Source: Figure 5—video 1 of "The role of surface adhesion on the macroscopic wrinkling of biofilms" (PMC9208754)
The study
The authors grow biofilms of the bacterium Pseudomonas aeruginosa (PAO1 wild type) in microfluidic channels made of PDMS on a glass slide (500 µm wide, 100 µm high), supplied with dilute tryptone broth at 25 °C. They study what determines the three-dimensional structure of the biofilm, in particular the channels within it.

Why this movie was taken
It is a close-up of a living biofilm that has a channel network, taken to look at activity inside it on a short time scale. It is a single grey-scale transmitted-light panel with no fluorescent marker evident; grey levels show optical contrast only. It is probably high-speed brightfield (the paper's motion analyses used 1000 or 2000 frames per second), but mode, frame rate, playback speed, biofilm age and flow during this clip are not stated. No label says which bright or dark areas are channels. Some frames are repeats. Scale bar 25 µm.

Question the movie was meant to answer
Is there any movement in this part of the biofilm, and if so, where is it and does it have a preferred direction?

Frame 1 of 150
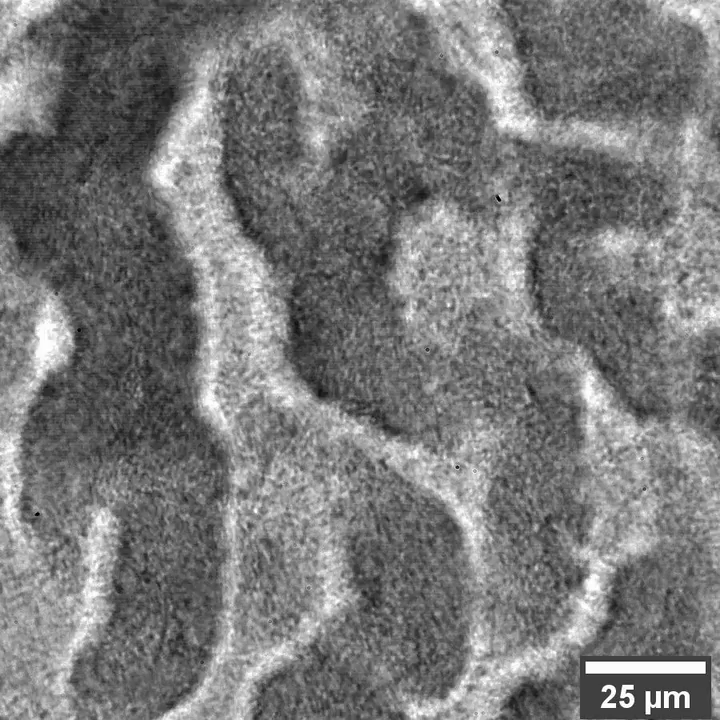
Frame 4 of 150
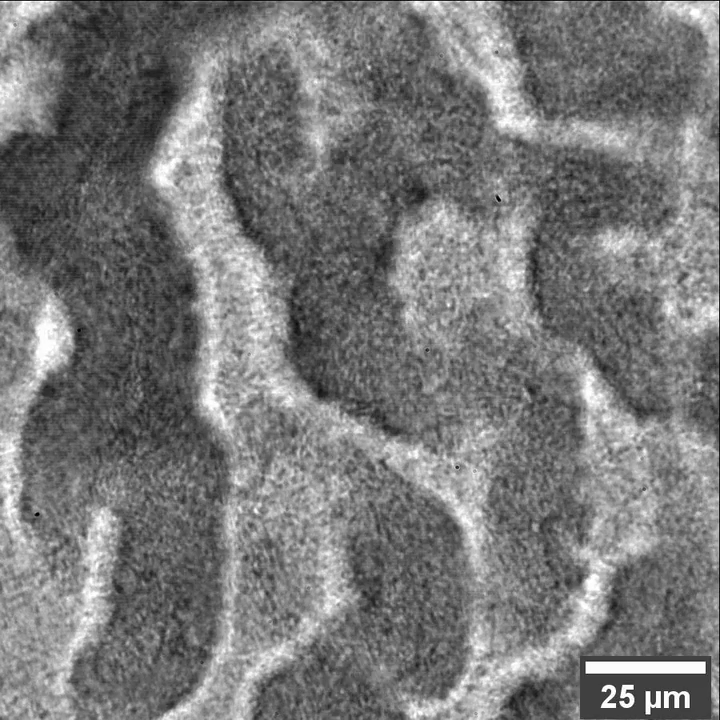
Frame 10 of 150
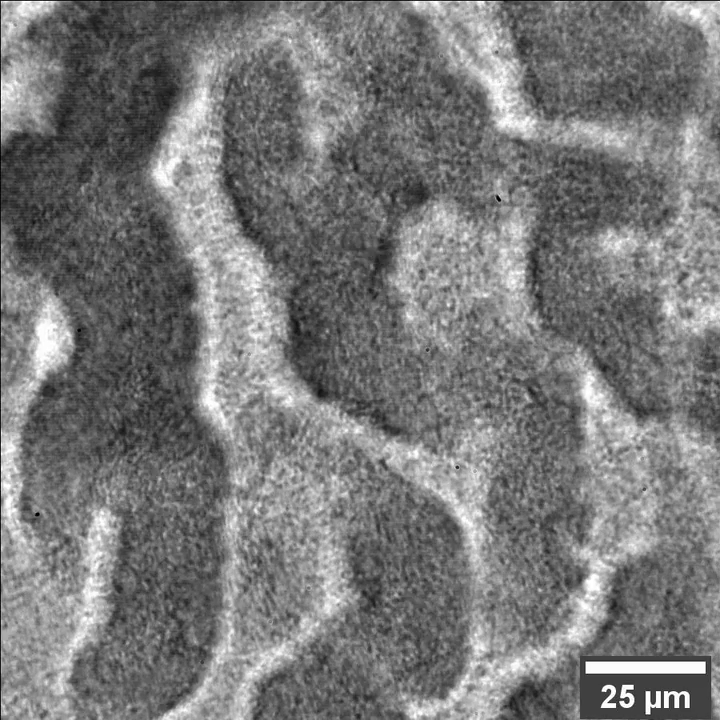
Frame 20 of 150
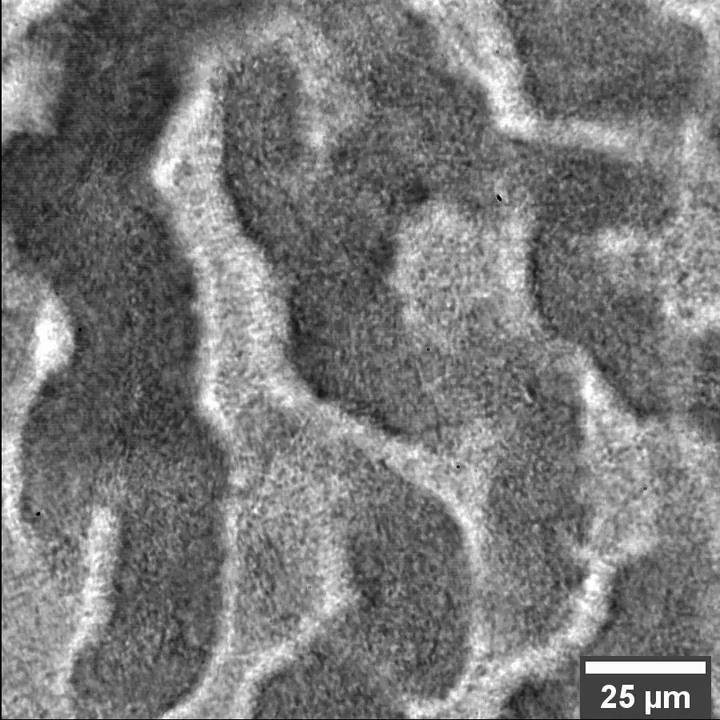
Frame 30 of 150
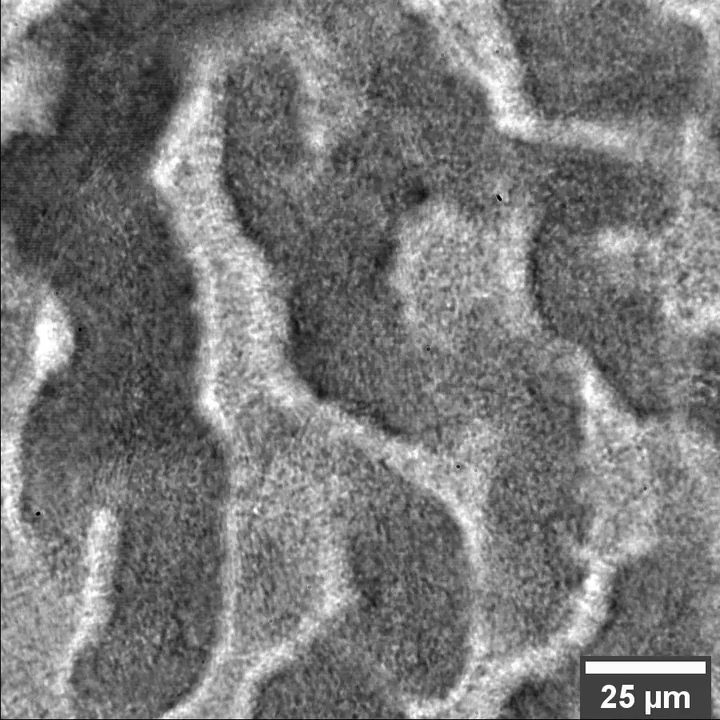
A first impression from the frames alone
Sustained cell-scale agitation without net transport or visible collective flow. Seen: grain is replaced continually, earlier measurements gave about 0.01 µm or less mean shift per frame, and half or more of the pattern is recognisable one frame later; no swirl or jet is visible. Established: dense swimming bacteria often show collective swirls, whereas jostling particles do not. Inference: the compartment may hold dilute or crowded short-path swimmers, loosely held cells, or passive Brownian cells. The retained pattern may also include a static layer above or below the mobile cells. Which case holds decides whether the channels house an active population.

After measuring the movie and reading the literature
Swimmers in biofilm channels, with hints of eddies
The restless grain in parts of this biofilm is best explained by the swimming bacteria the authors already reported, with no common direction and no strong swirls, although averaging over time hints at weak, steady eddies a few micrometres across whose reality is not settled.

The decisive controls, non-motile mutants, fixed biofilm and raw images of known frame rate, could not be run, so swimming is inferred. The agitation itself is plain: 6 of 6 mobile zones in this movie and 2 of 2 other movies.

Sharply bounded zones change their grain continually beside still ones, with tenfold more pixel variance and negligible drift. Grain keeps 0.47 of its pattern after one unique frame, more for coarse features, almost nothing after fifteen. Averaged over all zones, drift is about 0.004 µm per frame, by a method that recovers 0.05 px shifts. Single zones reach 0.03 µm. Frame by frame, places 6.5 µm apart move independently; an injected 1 px swirl field is obvious, 0.5 px marginal, 0.25 px missed. The first reader is right about a common direction and strong swirls, with that floor stated.

What moves? The decay rate climbs almost linearly with wavenumber. Matched simulations passed through H.264 reproduce this with swimmers (0.44 to 1.04 against 0.46 to 1.04) but not with diffusers (0.40 to 1.40). One measurement disagrees: decay with time is slower than in any simulation, suggesting a slow minority or broader speeds. The paper adds stronger evidence. Figure 5a shows this very field at 81 h with a matching activity map, and almost no activity two hours later in unchanged structure. Its text states that the channels hold motile bacteria without preferred direction, swimming at 20-30 µm/s by DDM. Observation, explanation and proposed test are therefore already in the source; swimming cells in matrix-free cavities were known earlier still.

'Without visible collective flow' holds for the eye, but perhaps not for the time average. Local displacements repeat between independent halves (r 0.59, still zones -0.05), in 6 of 6 zones. They are coherent over about 4 µm, rotational, of both signs and undiminished through the clip, and compressed reversible simulations lack the rotation. Against this, no zone shows the doubling with lag that real drift requires (0.96-1.73, 0 of 6), the other movies lose the pattern at lag 2, and still zones can give false displacements. Weak recirculation, tethered spinning cells and processing bias remain open. I give real steady motion somewhat under even odds and fluid eddies about one in four. The result is mainly ordinary and already published.

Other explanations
1. Passive Brownian or loosely held cells as the main signal (about 5%). For: no common drift; data time exponents below 1. Against: wavenumber dependence, loss of activity in two hours without structural change. A slow minority is allowed.

2. Noise, compression or registration as the main signal (about 1%). Against: tenfold variance contrast, match by eye to the published activity map.

3. Strong collective turbulence (about 2%). Against: no instantaneous correlation at 6.5 µm where injected 1.0 px swirls are found. Below 0.25-0.5 px per frame it is untested.

4. Weak eddies as a codec or estimator effect (about 55%). For: 0 of 6 zones show full lag doubling; false persistence in still zones; absent at lag 2 in 2 of 2 other movies; true encoder unknown. Against: simulated swimmers through H.264 at two qualities gave curl power 0.13 and 0.04 against 4.55; no 16-px block effect.

5. Weak eddies as tethered spinning cells or cells looping at walls (about 15%). For: 4 µm coherence, both signs, persistence. Against: no individual seen; one-handed circling disfavoured by zero mean curl.

6. Nutrient flow driving the channels (about 1%): disfavoured by the small mean drift and flow-independent swim speed in the paper.

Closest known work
NEAREST: PMC9208754 (source, opened): same movie and same conclusion, motile cells without preferred direction. Left as new: only the unproven weak steady eddies and the detection floor for swirls. PMC2654510 (opened, passages): swimming P. aeruginosa in matrix-free microcolony cavities before dispersal; same phenomenon in microcolonies rather than buckled channels, no flow analysis in the passages read. PMC9273218 (opened, passages): Bacillus swimmers tracked in a Staphylococcus biofilm; invaders, not residents. PMC11929451 and PMC6203773 (opened, passages): confined dense swimmers form vortices tens of µm across; stronger, larger, not in biofilm. PMC6457493 (opened, passages): DDM separating q-independent, ballistic and diffusive terms in semen; method match. Wilson 2011 and Purevdorj-Gage 2005: cited by these papers, not opened.

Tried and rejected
Instantaneous swirls: none above the 0.5-1.0 px floor. Shared temporal mean as the cause of persistence: separate means leave r near 0.5. GOP phase: all phase pairs positively correlated, 0.10-0.48. Block grid: no effect. H.264 null at two qualities: no matching curl. Steady vortex at x415, y605: quarters -0.02, -0.19, -0.10, -0.27 px, so not claimed. Wall-parallel streaming: normal and tangential power similar. Unmatched simulations replaced by matched ones. FFT peaks in videos 2 and 3 too noisy. Figure 1 video 1 not opened: a 15 h growth timelapse cannot test fast motion.

